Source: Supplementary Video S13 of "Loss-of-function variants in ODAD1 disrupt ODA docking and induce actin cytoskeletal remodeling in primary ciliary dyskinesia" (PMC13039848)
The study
The authors examine airway cells from patients with primary ciliary dyskinesia who carry variants in ODAD1, a gene encoding a component of the complex that docks outer dynein arms (ciliary motors) onto the ciliary axoneme. Nasal epithelial cells are filmed fresh, or grown as air–liquid interface (ALI) cultures, which differentiate into an airway-like epithelium.

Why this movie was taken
It belongs to a set of ALI culture recordings, one from a healthy control and four from patients. This one is from patient PCD-4, homozygous for the splice-site variant c.-41-2A>C, with no drug or gene delivery. ALI cultures in this set were analysed on day 24 of differentiation. Single panel, label-free, greyscale high-speed video with differential interference contrast optics, 60× oil objective, 37 °C, in M199 medium just after mucus removal. There is no fluorescent marker. Recordings were made at 255 frames per second; the file has 2000 frames. No clock is printed. Scale bar 20 µm.

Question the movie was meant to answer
What movement, if any, do the cilia of this culture show, and what are its frequency, amplitude and coordination?

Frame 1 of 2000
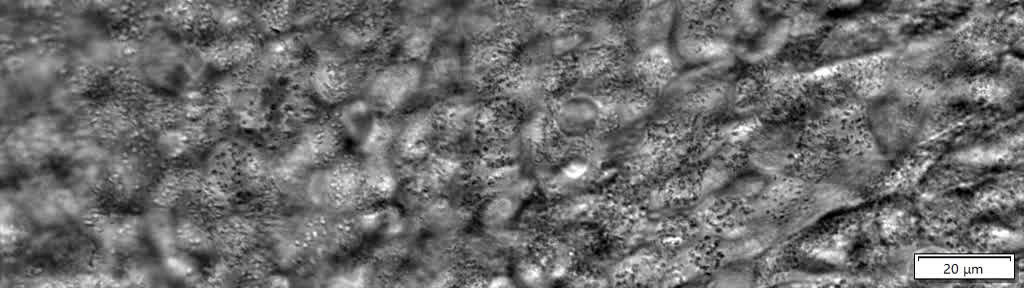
This is an airway epithelium rebuilt from a patient's nasal cells, viewed through its surface. In such cultures, basal cells give rise to secretory cells and to multiciliated cells, each carrying a couple of hundred motile cilia. Cilia normally bend because dynein motors slide neighbouring microtubule doublets. Outer dynein arms supply much of the power and set beat frequency, while inner arms mainly shape the bend. ODAD1 belongs to the complex that anchors outer arms to the doublets. The homozygous c.-41-2A>C change hits a splice acceptor upstream of the coding sequence, so it probably reduces properly spliced transcript. If docking fails, residual motion should be weak, stiff or absent, and mucus would not be cleared; the recording tests this.

At the outset the epithelium is a continuous, uneven sheet: cell outlines a few to about 10 µm across crowd together, with longer ridges or folds crossing one side. Fine dark and bright puncta stipple many apical surfaces in patches, with smoother cells between. They are probably cilia seen nearly end-on, though microvilli or granules at this focal plane could look similar. Differentiation therefore seems to have produced candidate ciliated cells, but one still frame cannot show whether any cilium beats, or how well neighbours coordinate.

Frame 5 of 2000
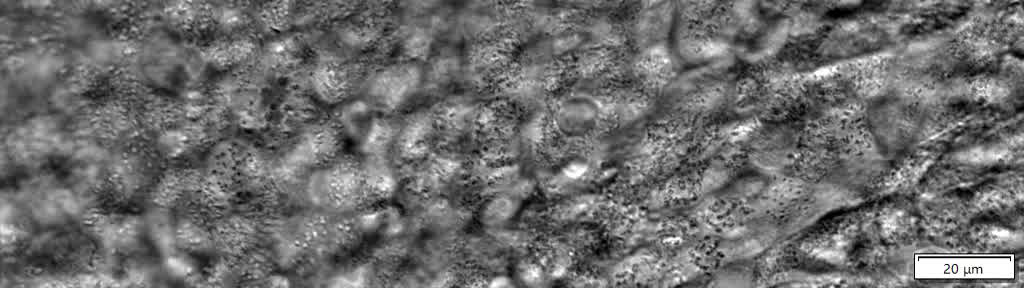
Nearly all of the epithelium shows no ciliary movement over this step. The puncta on the presumed ciliated surfaces keep the same spacing and arrangement, and the cell borders and ridges beside them hold still. The one exception is a small patch just beside the large rounded body, where the fine texture changes more than on any quiet surface of similar contrast. That change is small and seen only once, so it may be a cilium part-way through a stroke but is not yet a beat.

This is only weak evidence about motility elsewhere. If each file frame stands for one captured frame at 255 per second, about 16 ms have passed. That time base is supported by the healthy culture of the same set, whose cilia repeat about every seven to eight distinct images: this gives about 8 Hz, a normal airway rate, whereas counting distinct images as consecutive captures would give an implausible 33 Hz. A normal beat would thus last about 120 ms, and a working cilium would cover only a small part of its cycle here. The stillness fits loss of outer-arm power, but slow beating, or cilia caught between strokes, would look the same.

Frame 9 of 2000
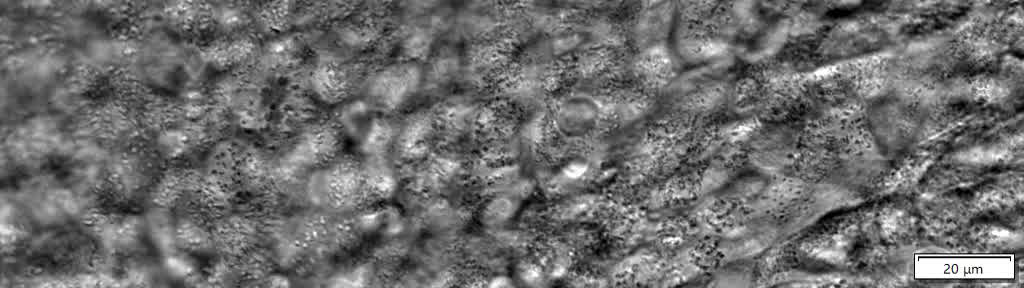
The epithelium shows no clear ciliary beat in this step. The densely stippled cells on the side away from the ridges carry fine streaks about 1–2 µm long, probably cilia seen obliquely, but their small changes in contrast are no larger than those on quiet surfaces, so they do not count as deflection. The patch beside the rounded body, and a cell about 10 µm across lying against the edge of a ridge, change about as much as the most variable quiet surfaces. Either could hold cilia moving slowly, such as inner arms might still drive when outer arms are scarce, but neither rises clearly above compression flicker here.

Elsewhere the presumed cilia seen end-on keep their positions, with no sweep or wave passing between cells. Only about 30 ms have probably elapsed since the start, roughly a quarter of a normal beat, so this cannot separate immotility from slow or weak motion. Repeated return of the same structures to the same positions would support residual beating.

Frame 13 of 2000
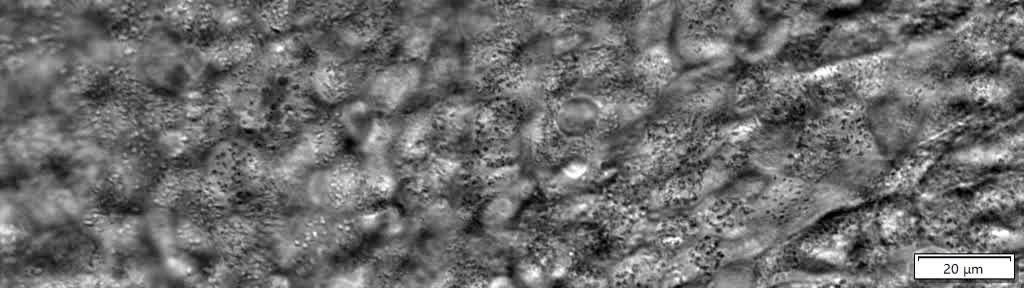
A few cells now show a small real change in their surface structures, while most of the epithelium stays still. Over the 45–50 ms since the start, the fine texture of the cell lying against the ridge edge, and of the surface just beside the rounded body, has altered more than on any quiet surface of similar contrast. A slow partial bend of cilia would produce this, though the span is too short to show a stroke being completed or repeated.

In the stippled cells away from the ridges, individual bright and dark puncta can be matched one to one, and the larger dark spots and cell borders beside them stay fixed. If these puncta are cilia, their shafts are not sweeping measurably; if they are microvilli or granules, their stillness says nothing about dynein. The short streaks there show no change beyond flicker, and no wave crosses cell boundaries.

The time covered is still well under half of a normal beat. Failed anchoring of outer arms fits both the widespread stillness and a few weakly moving cells, but cannot be told apart yet from cilia that are simply between strokes.

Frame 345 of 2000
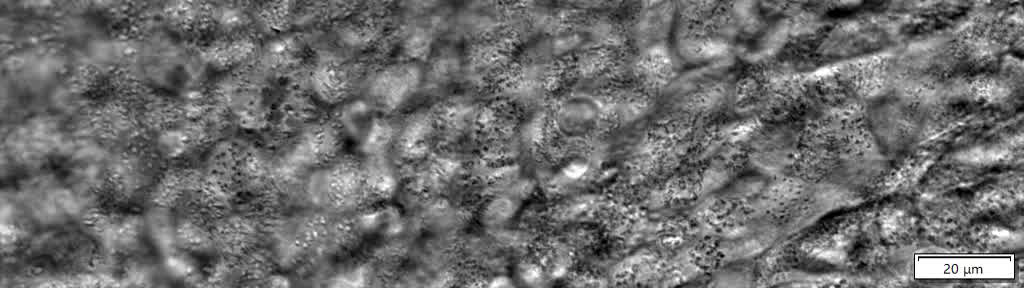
Residual ciliary beating now shows itself at a few isolated sites, while the rest of the epithelium stays still. Beside the rounded body, a fine dark shaft or tip sweeps across the cell surface by about 2 µm, fades and reappears at its starting point; strokes recur about every 120 file frames, or 2 per second if one file frame is 1/255 s. On the cell against the ridge edge, several short streaks shift back and forth by about 1 µm within an area the size of one cell. Such repetition at fixed places points to ciliary motors rather than drifting debris, and thermal jitter would not keep this rhythm.

Most other surfaces, including the stippled cells away from the ridges, keep their puncta one to one over this interval, about 1.3 seconds or some 11 normal beats. If those puncta are cilia, too few outer arms are probably docked to drive a visible bend, and the few slow, small strokes could be driven by inner arms or by a small remainder of docked outer arms. Microvilli, or cilia outside this focal plane, remain alternatives for the still surfaces.

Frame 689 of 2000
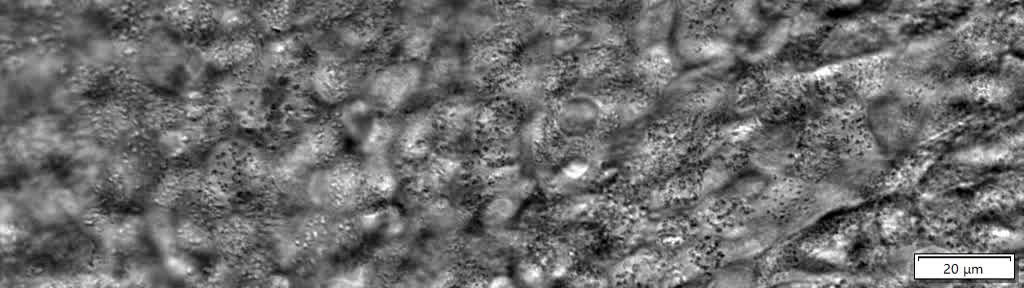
The isolated cilia keep beating slowly while nearly all neighbouring surfaces stay still. The shaft beside the rounded body makes three more strokes about half a second apart. On a cell between the rounded body and the ridges, another dark streak moves very differently: it bends gradually by about 1 µm, holds the bent position, then snaps back within some 50 ms. A slow bend with abrupt release suggests that a few dyneins build up strain until they let go together, although this is a guess from the movement alone. The cell against the ridge edge also remains active, with its streaks rearranging out of step with both.

The finely granular surfaces beside these sites keep the same spacing of bright and dark puncta over this interval, about 1.35 seconds or 11 normal beats, so full-amplitude beating there, even slowed to one or two per second, is unlikely. The rounded body and bright granules stay in place and give no sign of fluid transport, though they may simply be attached. Sparse, slow, unsynchronised strokes fit cilia short of docked outer arms, but the images cannot show dynein directly.

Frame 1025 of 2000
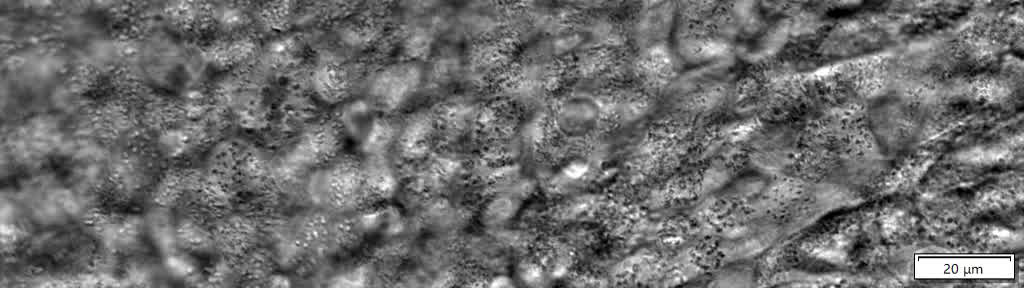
Residual beating continues at the same few sites, and the rest of the epithelium has not visibly changed for about four seconds. The shaft beside the rounded body again strokes about twice per second, and the streak between the body and the ridges completes another slow bend and snap-back, nearly a second after its last. Because each site keeps its own rhythm, neighbouring cells are not being entrained; with so few moving cilia, the fluid coupling that normally helps synchronise them would be weak.

The dark puncta on most cells beside the ridges and the granules among the rounded cells still match one to one. Cells beating independently would be unlikely all to return to the same phase, so these surfaces carry no ordinary or slowed full-amplitude beat. Mucus was removed just beforehand, so a heavy mucus load is an unlikely brake. Failed outer-arm docking remains a good explanation, probably leaving most axonemes below the drive needed to bend. Poorly ciliated cells at day 24, or focus on microvilli or ciliary bases, could also give still puncta, although vigorous beating above them should make the image shimmer.

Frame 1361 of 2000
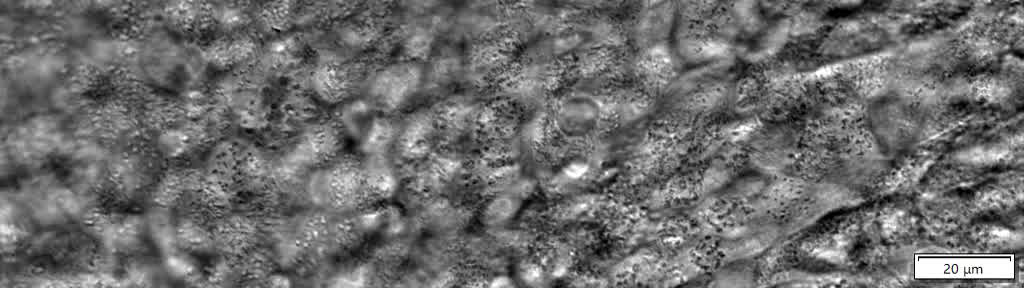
Only scattered cilia or small tufts beat, and most of the epithelium remains still after about 5.3 seconds, some 45 normal beats. The cell against the ridge edge changes most in this interval, its streaks shifting by about 1 µm over an area roughly 10 µm across, so a whole small tuft is probably moving weakly there. The shaft beside the rounded body keeps its half-second rhythm, and other small sites move about once per second. This unevenness is notable because every cell carries the same homozygous germline variant. Splicing or docking may fail to different degrees in different cells or cilia, or some cilia may lie in a better plane to be seen.

One identification needs tempering. On some cells the larger dark spots lie roughly 1–2 µm apart, whereas cilia in a mature tuft typically stand only a few tenths of a micrometre apart. Those still spots are therefore more likely granules or clumped or sparse cilia than a full ciliary carpet. The finer stipple and short streaks remain the better candidates, and only a small minority of them show measurable movement.

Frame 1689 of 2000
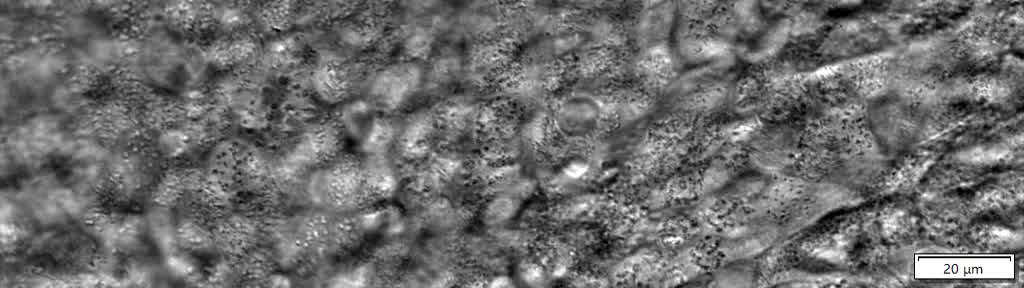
The residual beat persists at its few sites, and the still majority has not changed after about 6.6 seconds. The streak between the rounded body and the ridges makes two more slow bends with fast snap-backs, roughly 0.8–1.3 seconds apart, so its timing is irregular; the shaft beside the body strokes more regularly, at about 2 per second. By contrast, a small group of parallel oblique streaks on a nearby cell, probably cilia leaning over, keeps the same slant, spacing and place. A working tuft would sweep through a range of angles, so cilia a few cells apart differ between slow movement and complete stillness.

In other patients with ODAD1 variants, outer arms are reduced and most cilia are immotile, with a few showing stiff, dyskinetic beating [PMC8835943]; one patient with two splice-site variants beat at about 0.8 Hz against 12 Hz in controls [PMC10651219]. This culture fits that pattern: mostly immotile, with rare slow strokes. Inner arms, or a small remainder of docked outer arms, could drive these. Twitches below the resolution, or poor ciliation under some of the stipple, remain possible.

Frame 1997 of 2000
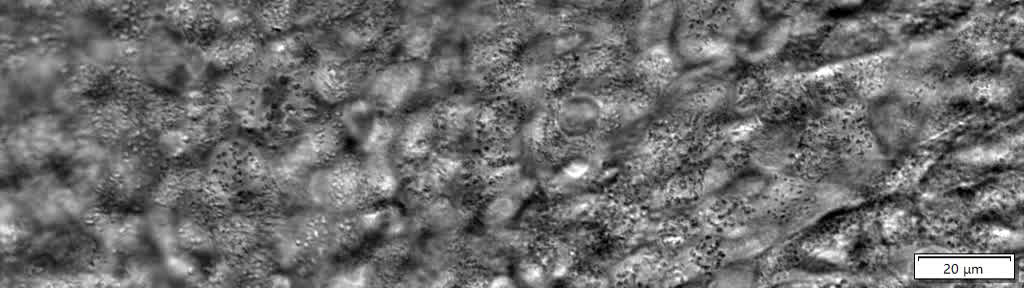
The few active cilia keep beating to the end of the recording, while most presumed cilia stay still throughout. The shaft beside the rounded body makes its last strokes at the same slow pace, and the cell against the ridge edge and the streak near it are still moving. The group of oblique streaks on a nearby cell keeps its slant, and puncta on most surfaces match those at the start apart from a drift of the whole tissue by about 0.2 µm.

Over about 7.8 seconds, then, residual motion occupies only some 2–4% of the field, in roughly 20 small sites. They beat at about 1–3 per second, where the healthy culture on the same time base reaches about 8. The clearest strokes span only about 1–2 µm, and neighbouring sites share no rhythm. Failed outer-arm docking remains the likeliest explanation for both the stillness and the slow strokes. Continued rhythmic beating shows that at least these cells still have ATP and working motors, which makes general death or energy loss less likely as the cause. ODAD1 and outer-arm dynein staining with a ciliary marker would show whether still surfaces carry cilia without outer arms, or few cilia at all.

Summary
Multiciliated airway cells move mucus by bending their cilia. Outer dynein arms, docked with the help of ODAD1, slide neighbouring microtubule doublets and provide much of the power, while inner arms mainly shape the bend. This patient's splice-site variant probably lowers properly spliced ODAD1 transcript, leaving outer arms poorly anchored.

The day-24 culture formed a continuous sheet with stippled and streaked cell surfaces, some of them probably ciliated. Most of these presumed cilia stayed in place from frame 1 to frame 1997, about 7.8 seconds if one file frame is 1/255 s. That time base puts the healthy companion culture at a normal 8 Hz or so; treating the distinct images as consecutive captures would put it near 33 Hz. Against this stillness, roughly 20 small sites moved persistently. Beside the large rounded body, a shaft swept about 2 µm at about 2 strokes per second. Nearer the ridges, a streak bent slowly and snapped back about once per second, and a cell against the ridge edge had a weakly moving tuft. The rounded bodies and bright granules did not travel, so nothing indicates fluid transport. Widespread stillness with rare slow strokes fits failed outer-arm docking, with inner arms or a few remaining outer arms supplying too little power.

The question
Some cilia do move, but few and weakly. Motion covers some 2–4% of the field, against about 80% in the healthy culture. Frequency at the active sites is about 1–3 Hz, a tenth to two-fifths of the healthy culture whatever the time base. Amplitude at the clearest sites is about 1–2 µm in the plane of view. Sites keep different rhythms and no wave passes between cells, so coordination is absent. The supplied kymograph line missed the stronger sites, which is why it looks flat. The movie answers only partly whether the still surfaces are immotile cilia. No marker identifies them, so sparse ciliation or focus below the tips remains possible, as do sub-resolution twitches. It cannot show that ODAD1 loss is the cause, though the continued strokes argue against general loss of energy.

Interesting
The residual strokes differ in form. One site sweeps regularly, another bends gradually and releases within some 50 ms. The slow bend may mean that few motors build strain until they detach together. I am sure of the two patterns, unsure of the mechanism. Side-view recordings of single cilia, with ODAD1 and outer-arm staining afterwards, would test it.

Genetically identical cells range from still to slowly beating. Splicing or docking may be incomplete to different degrees, or ciliation and focus may differ. The movement difference is clear; its cause is not. Staining the same field for ODAD1, outer-arm dynein and acetylated tubulin would help.

Surface texture differs between regions. Coarse dark spots dominate on and near the ridges, finer bright stipple and streaks farther away. This could mean uneven differentiation, with granular secretory cells or sparse cilia beside denser tufts, or simply different focal heights. I am fairly sure of the difference, not of its cause. A focus series, then tubulin and mucin staining, would test it.

